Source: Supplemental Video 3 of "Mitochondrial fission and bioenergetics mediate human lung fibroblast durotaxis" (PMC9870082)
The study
The authors culture primary human lung fibroblasts, isolated from donor lungs, on collagen-coated polyacrylamide gels of soft, stiff or graded stiffness, and examine their mitochondria and migration.

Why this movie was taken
Videos 2 and 3 are a pair tracking single fibroblasts on stiffness-gradient gels, with either P259 (a cell-permeable peptide that blocks the DRP1-MFF interaction and so inhibits mitochondrial fission) or its TAT carrier control peptide. The file gives no caption beyond its number; Video 3 is probably the P259 cell, but this is unsure. Single panel, greyscale transmitted-light time-lapse, with no fluorescent marker. No clock is printed; the paper's single-cell tracking is described as 24 h for another video, and the interval here is not given. The white bar at lower right is presumably a scale bar; its length is not stated. The direction of increasing stiffness is not marked.

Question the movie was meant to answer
How does a single fibroblast behave and move on a stiffness gradient under this peptide treatment?

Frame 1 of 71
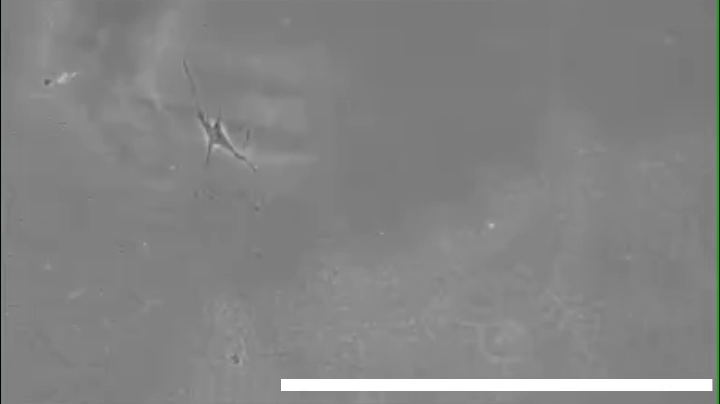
A single primary human lung fibroblast is gripping a collagen-coated polyacrylamide gel whose stiffness changes across the field. It holds on through integrins, and actomyosin pulls against those contacts. In other work, fibroblasts on such gradients often move toward stiffer ground (durotaxis), because adhesions under higher resistance mature and bear more load. Protrusion, contraction and adhesion turnover all cost ATP, and mitochondrial fission, in which MFF recruits DRP1 to the outer membrane, is thought to help supply and position mitochondria for this work. The experiment asks whether migration changes when that interaction is blocked by P259, or is left intact with the TAT control peptide; which peptide this cell received is not certain, and its mitochondria cannot be seen here.

The fibroblast is attached but only modestly spread. Its small, thick body, edged by a phase-type halo, is drawn into concave sides between several tapering arms, as expected if contractile tension pulls between a few anchored tips. One very long, thin process opposes a shorter, stouter one, giving the cell a long axis, while lesser spikes leave the sides. No broad lamellipodium is evident, so front and rear are undecided; the long process could be a leading extension or a tail not yet released. A single frame cannot show movement.

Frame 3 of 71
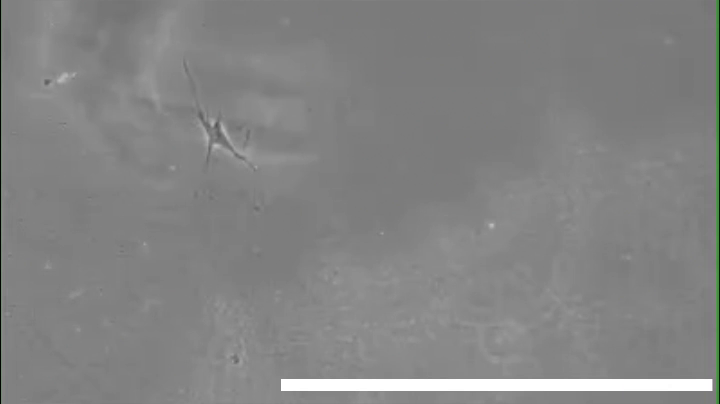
The fibroblast shows no change here because the movie has not sampled it again: the same exposure is held over these frames, with only a slight refinement of the picture. The body, the long thin process and the stouter opposing arm therefore have to look the same, and nothing can be said about whether a contact is holding, slipping or renewing.

The taut arms and concave sides still fit a cell balanced between several anchored tips, with front and rear undecided, but that comes from the posture alone. The apparent stillness is not a pause in migration and says nothing about the peptide. Only a fresh exposure can show whether the cell moves.

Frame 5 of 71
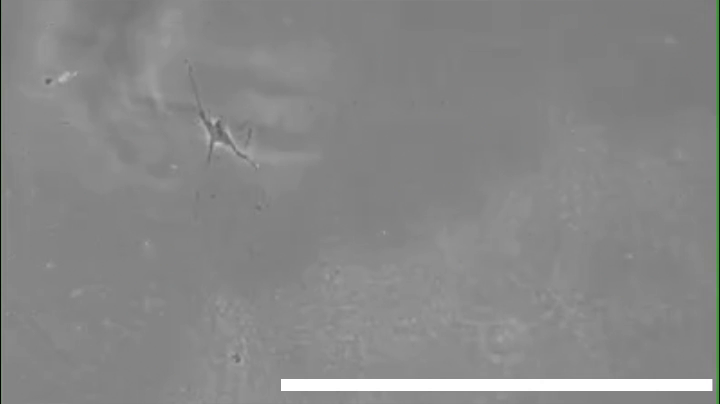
The fibroblast is trimming a fine probe while its main anchors hold. In this fresh exposure the slender spike that stood out from the body, on the side facing the detached-looking sliver, ends much closer to the cell. It was probably a weakly attached protrusion, with actin disassembly or contraction drawing it back once its tip failed to hold. The spike is so thin that loss of contrast could exaggerate the shortening.

The body and the tips of the long process and the stouter arm shift slightly, much of it with the whole field, so there is no clear movement toward either end of the gradient. The long process looks a little fainter but keeps its straight course, as expected if its tip contact is still loaded. To migrate, the cell would have to build a dominant protrusion or release one anchored end, and neither is evident. One sampled step does not separate P259 from control peptide.

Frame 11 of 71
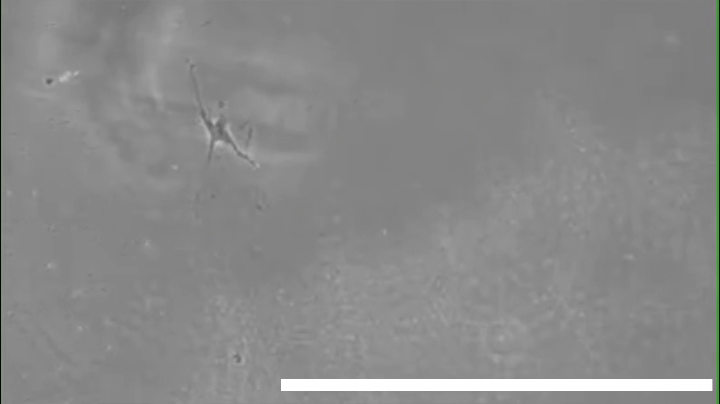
The fibroblast stays anchored, but its upper flank may be starting to probe the gel. A small dark knob appears just off the body, on the side between the long process and the detached-looking sliver beside the cell, near where the fine spike had ended before it shortened. It could be the tip of that probe re-extending, driven by actin assembly and testing for a foothold. A membrane bleb or a particle settling beside the cell is also possible, as its link to the body is faint and it appears abruptly. The cell is freshly sampled only once in this interval, so the knob's presence up to the end does not yet show that it lasts.

The long process is distinct again, with a slightly thicker tip, so its earlier faintness was probably image softness rather than thinning or withdrawal. Both main arms still end in essentially the same places and the body has barely shifted, so their adhesions are probably still holding against contraction. Even if the knob is a protrusion, it has not given the cell a front, and neither durotaxis nor a peptide effect can be read from it.

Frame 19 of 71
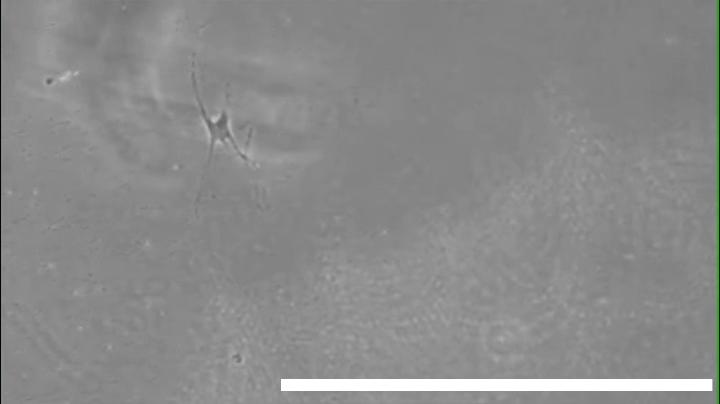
The fibroblast is shifting its bulk toward the flank where it has been probing. The knob there fades, a fine broken line now runs outward from the body, and the body corner beneath it becomes darker and sharper. Cytoplasm and cytoskeleton have probably been drawn toward a thin protrusion that has found some foothold, which favours a probe over a settled particle, though its link to the body is still faint. The thickest part of the body has moved by a fraction of its width, while the stouter arm thins where it leaves the body.

On the flank facing away from the long process, the short spike can now be followed into a thin, faint extension. Marks already lay along its outer course, and the surrounding gel texture sharpened over the same frames, so most of this is probably an existing thread becoming visible rather than new growth. Its base actually becomes fainter.

The long process and stouter arm still reach about as far as before. The cell is redistributing material inside its anchored outline without choosing a front, so neither durotaxis nor a peptide effect is readable.

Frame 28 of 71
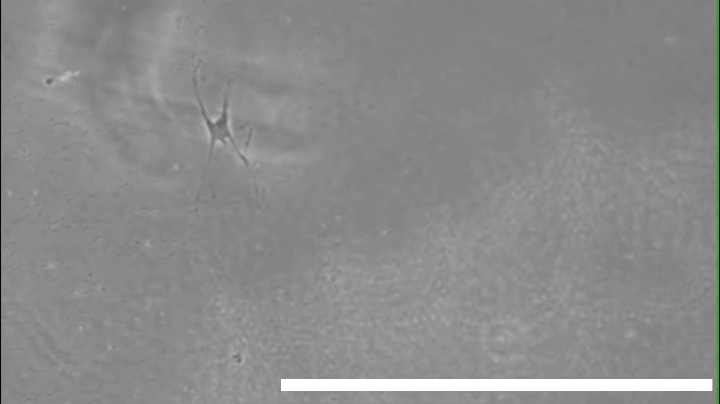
The fibroblast turns one tentative probe into a real arm as an older arm partly lets go. The fine line on the flank beside the long process becomes, in one sampled step early in the interval, a dark, tapering process continuous with a swollen body corner, and it persists. That settles the earlier doubt: this was a protrusion, not a particle. Cytoplasm and cytoskeleton have probably filled it behind a tip adhesion strong enough to resist contraction.

At that same step the stouter arm's thick part draws back by about half a body-width, bends and shows a small side spur, leaving on the gel the bright spot that had marked its tip. It then straightens, and a faint thread can be traced beyond it. Its old contact probably slipped, with a tether remaining attached farther out. The long process ends slightly closer to the body, with a small kink or fork near its tip, and the thin process on the opposite flank stays faint.

The body stays close to its place in an X-shaped stance. Two arms now point the same general way and the opposite side has partly yielded, a possible start of polarity, but not yet durotaxis or a readable peptide effect.

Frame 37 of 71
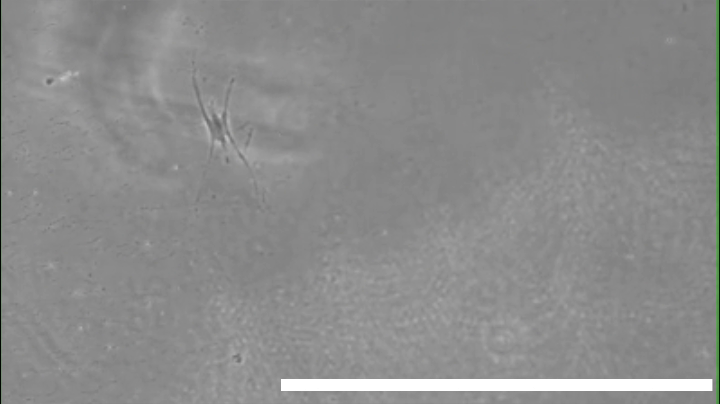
The fibroblast is spreading material outward along its arms and sending out short-lived probes. The stouter arm's thick part thins while the faint thread beyond it darkens into a slender, nearly continuous process several body-widths long. The thread was already traceable when the interval began, and its far marks stay where they were, so cytoplasm has probably flowed into an existing tether rather than a new tip growing out.

Between the long process and the newer arm, a short spike rises by mid-interval and is largely gone by the end, as expected of a probe that found no lasting foothold. A small dark knob emerges at the opposite end of the body in the last exposure, beyond a short spur from the body corner; a new probe and a bleb are both possible. The newer arm keeps its reach and gains a dark tip, consistent with a holding adhesion, while a knob forms at the long process's tip and smooths away again.

The body narrows and lengthens between these arms, probably under opposing traction, but barely shifts. Shape is changing faster than position, so there is still no clear front, and durotaxis and any peptide effect remain unresolved.

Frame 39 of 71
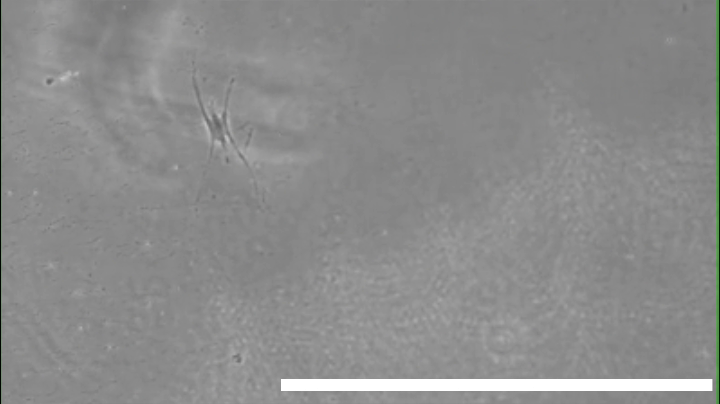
The fibroblast is not sampled again in this interval: the exposure is simply held, so its unchanged arms, body and small knob are not evidence of a pause. The opposed arms and narrowed body still fit a cell stretched between several contacts, but whether those contacts held, slipped or turned over during this time cannot be seen.

The knob at the stouter-arm end of the body therefore remains a single sighting, and a short probe, a bleb or a particle beside the cell all stay possible. Nor can anything be said about whether the slender process is thickening. Nothing here bears on durotaxis or the peptide.

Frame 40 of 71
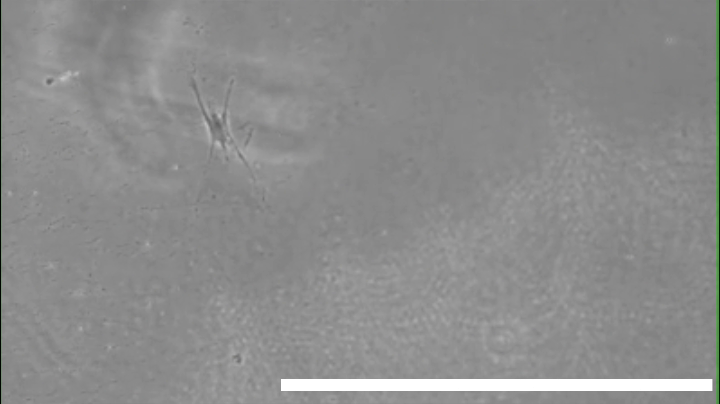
The fibroblast is freshly sampled here, and it is trimming and ruffling its edges while its long-range anchors hold. The knob at the stouter-arm end of the body shrinks, and a thin stalk now joins it to the body corner, which favours a short protrusion being drawn back over a loose particle. Small beads appear alongside the base of the stouter arm, probably local ruffles or blebs where the cortex is being rearranged. Between the long process and the newer arm, the remains of the earlier short spike fade further.

The long process loses its fine end: its thick shaft now stops in a blunt, slightly split tip, which fits a weakly attached tip slipping back, though such a fine end can also fade as the image changes. The newer arm and the slender process on the stouter side reach essentially as far as before, so opposing contacts are probably still balancing actomyosin pull. The body has not moved, and nothing here shows a chosen front, durotaxis or a peptide effect.

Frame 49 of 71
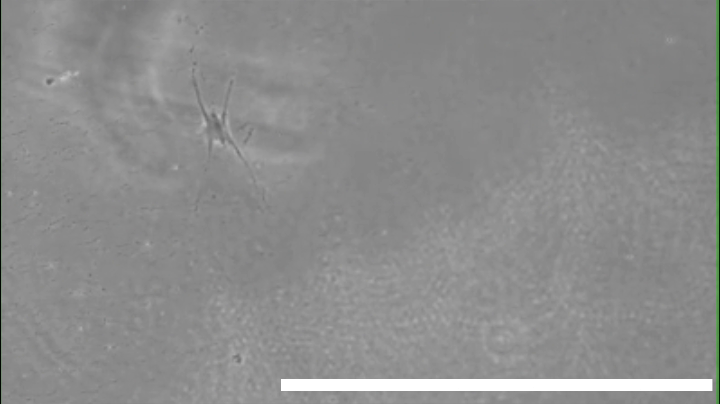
The fibroblast is re-extending and trimming different protrusions while its body stays put. The long process, which seemed to be withdrawing, instead lengthens mid-interval: its forked end is replaced by a straighter dark tip reaching beyond the kink. By the end, small beads lie along and past this tip. They could be cytoplasmic swellings in a very thin extension or remnants of partial recoil, so the extra reach may not be secure.

The small knob at the opposite end of the body disappears as that end becomes more compact, fitting a failed probe or resorbed bleb. The thin process on the far flank becomes clearer, probably a surviving tether refilling or tightening, while fine streaks beside the body there suggest brief edge ruffling. The newer arm and the stouter-side process hold their endpoints, so contraction is probably still balanced across several adhesions. This active but stationary cell shows no durotaxis and gives no readable peptide effect.

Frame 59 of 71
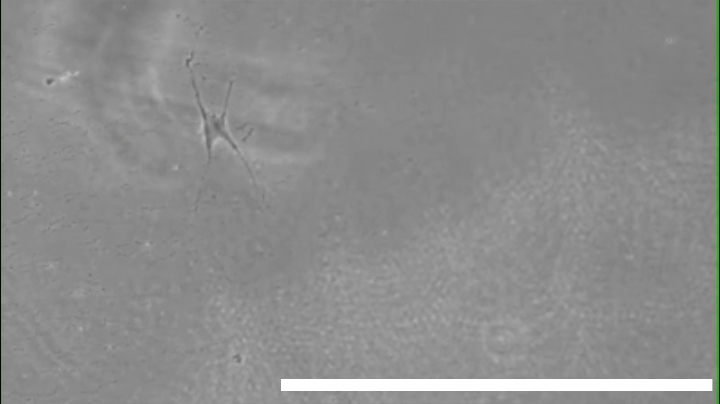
The fibroblast is reinforcing an old tether and extending its long process, still without moving its body. The thin process on the far flank fills out near the body by mid-interval and stays as a dark taper, while its outer stretch remains thin. Cytoplasm and contractile bundles have probably been drawn into it along a holding adhesion. The body edge between it and the stouter arm becomes concave, as expected when two anchored arms pull cortex between them.

The tip of the long process is busier. It sends out a short side spike, bends, then by the end reaches farther as a dark, kinked tip into the stretch where beads lay. This favours a thin extension being refilled or retraced over partial recoil, though its kink suggests the tip is not yet under steady tension.

The newer arm and the stouter-side process hold their endpoints. With growth on opposing sides, the cell is strengthening its X-shaped stance rather than choosing a front, and neither durotaxis nor a peptide effect is readable.

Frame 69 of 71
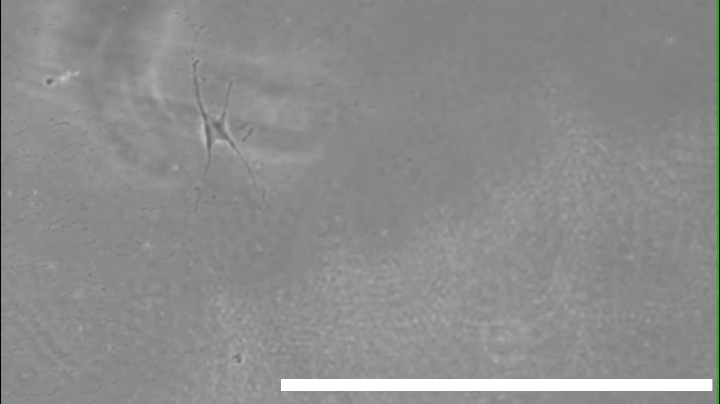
The fibroblast is re-anchoring its long process while keeping its X-shaped stance. The kinked tip first opens into a small fork, then condenses into a compact dark knob. As it does so, the whole outer shaft swings toward the newer arm and becomes smoother and darker. The tip's old contact probably slipped or was released, and contraction pulled the shaft onto a new foothold, filling it behind. It gained no clear reach, and only faint beads lie beyond the tip, so the extension there still looks insecure.

Between these two arms the small bump on the body edge smooths away, probably a spike resorbed as the cortex is pulled taut. The far-flank process keeps filling: its dark base reaches farther out and joins more continuously to the thin outer stretch, which itself stays faint. Cytoplasm is probably still being drawn along a tether that holds. A small dark speck appears beside that stretch, perhaps a bead of cytoplasm or debris.

The newer arm and stouter-side process hold, and the body stays put. One anchor has moved sideways without freeing the opposite side, so there is still no durotaxis or readable peptide effect.

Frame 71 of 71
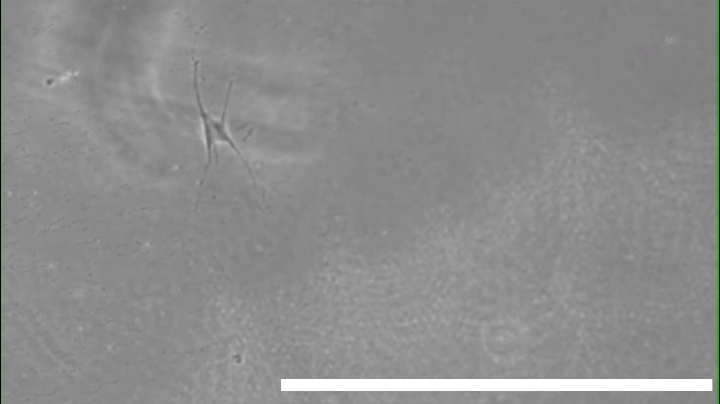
The fibroblast is still sending out new probes as the movie ends. A short, thin spike now projects from the concave body edge between the stouter arm and the far-flank process, where the edge was smooth two frames ago. Local actin assembly probably pushed it out, although a retraction fibre or fold under tension is possible, and there is no later frame to show whether it anchors. On the thin outer stretch of the far-flank process, a dark, sharp bead now sits on the thread, close to where a speck lay beside it. Cytoplasm pooling in a filling tether is likely, though a particle caught on it is possible.

The long process keeps its knobbed tip, the other arms hold, and the body stays put. Over the whole movie the cell has remade its arms repeatedly, and contacts at arm tips have probably slipped, yet the body has shifted by less than a tenth of the cell's span and no rear release has carried it away. That would fit impaired migration under P259, but one cell of uncertain treatment, with no marked gradient direction, cannot establish it.

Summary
A fibroblast migrates by extending actin-driven protrusions, anchoring them through integrins, pulling with actomyosin and releasing its rear. This cell shows protrusion, and probably anchorage, pulling and slipping at arm tips, but no rear release that moves the body. No clock is shown, so times are frame numbers; each exposure is held for several frames, so the cell is sampled only about 19 times. In frames 1–11 it is modestly spread, with one long thin process opposing a stouter arm; a fine spike shortens and a small knob appears near where it ended. By frame 19 the thick part of the body has shifted toward that probe, and at frame 20 the probe is a lasting arm while the stouter arm's thick part draws back. By frame 37 cytoplasm has spread along a thin thread beyond the stouter arm, giving an X-shaped stance with arms on opposing sides. From frame 44 to 59 the long process lengthens again and, from frame 53, the far-flank tether fills near the body. By frame 69 the long process's shaft has swung onto what is probably a new foothold, and at frame 71 a new spike appears. Opposing contractile pulls probably stay close to balance throughout.

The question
The movie answers this partly. It clearly shows one fibroblast that keeps remodelling its arms but hardly moves its body: from first to last frame the body shifts by less than a tenth of the cell's span, part of it drift of the field. The companion cell in Video 2, sampled on the same schedule, repeatedly shortens or rounds up, re-extends, and carries its body about a third of the scale bar's length, roughly two of its own starting lengths. So a cell in this assay can release and travel, and this one does not. The movie does not show durotaxis, because the direction of stiffness is unmarked and there is almost no net displacement. It also cannot show what the peptide does: P259 is likely but unconfirmed here, the interval is unknown, and the pair is one cell each. Impaired migration under P259 would fit, as P259 lowers mitochondrial motility in neurons and ATP in mouse brain (PMC6145916), but so would a naturally slow cell.

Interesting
1. Two arms, the stouter arm and the far-flank process, became visible or thicker along lines where faint marks already lay. The picture itself sharpens over the first half of the movie, so part of the early apparent growth is not growth. Later filling of the far-flank tether, when sharpness was steady, is real. The cell may be refilling thin tethers, or following retraction fibres or matrix from an earlier visit. Moderately sure of the pattern, unsure of the cause. Membrane dye, fibronectin staining and imaging from seeding would separate these.

2. Arm tips seem to let go without freeing the body: the stouter arm's thick part drew back at frame 20, and the long process swung sideways between frames 59 and 69 while its tip condensed. Local adhesion turnover may work while whole-cell release does not. Fairly sure of both movements, unsure of the mechanism. Fluorescent paxillin with traction force microscopy would test it.

3. The cell uses slender opposed arms and no broad lamellipodium is evident, whereas the Video 2 cell is usually a compact spindle. Low local stiffness, weak Rac activity or limited ATP near the tips could each favour many competing anchors. Sure of the shape, speculative about the cause. Measuring gel stiffness under the cell, imaging a Rac sensor, mitochondria and ATP in the arms, and comparing many TAT and P259 cells would help.

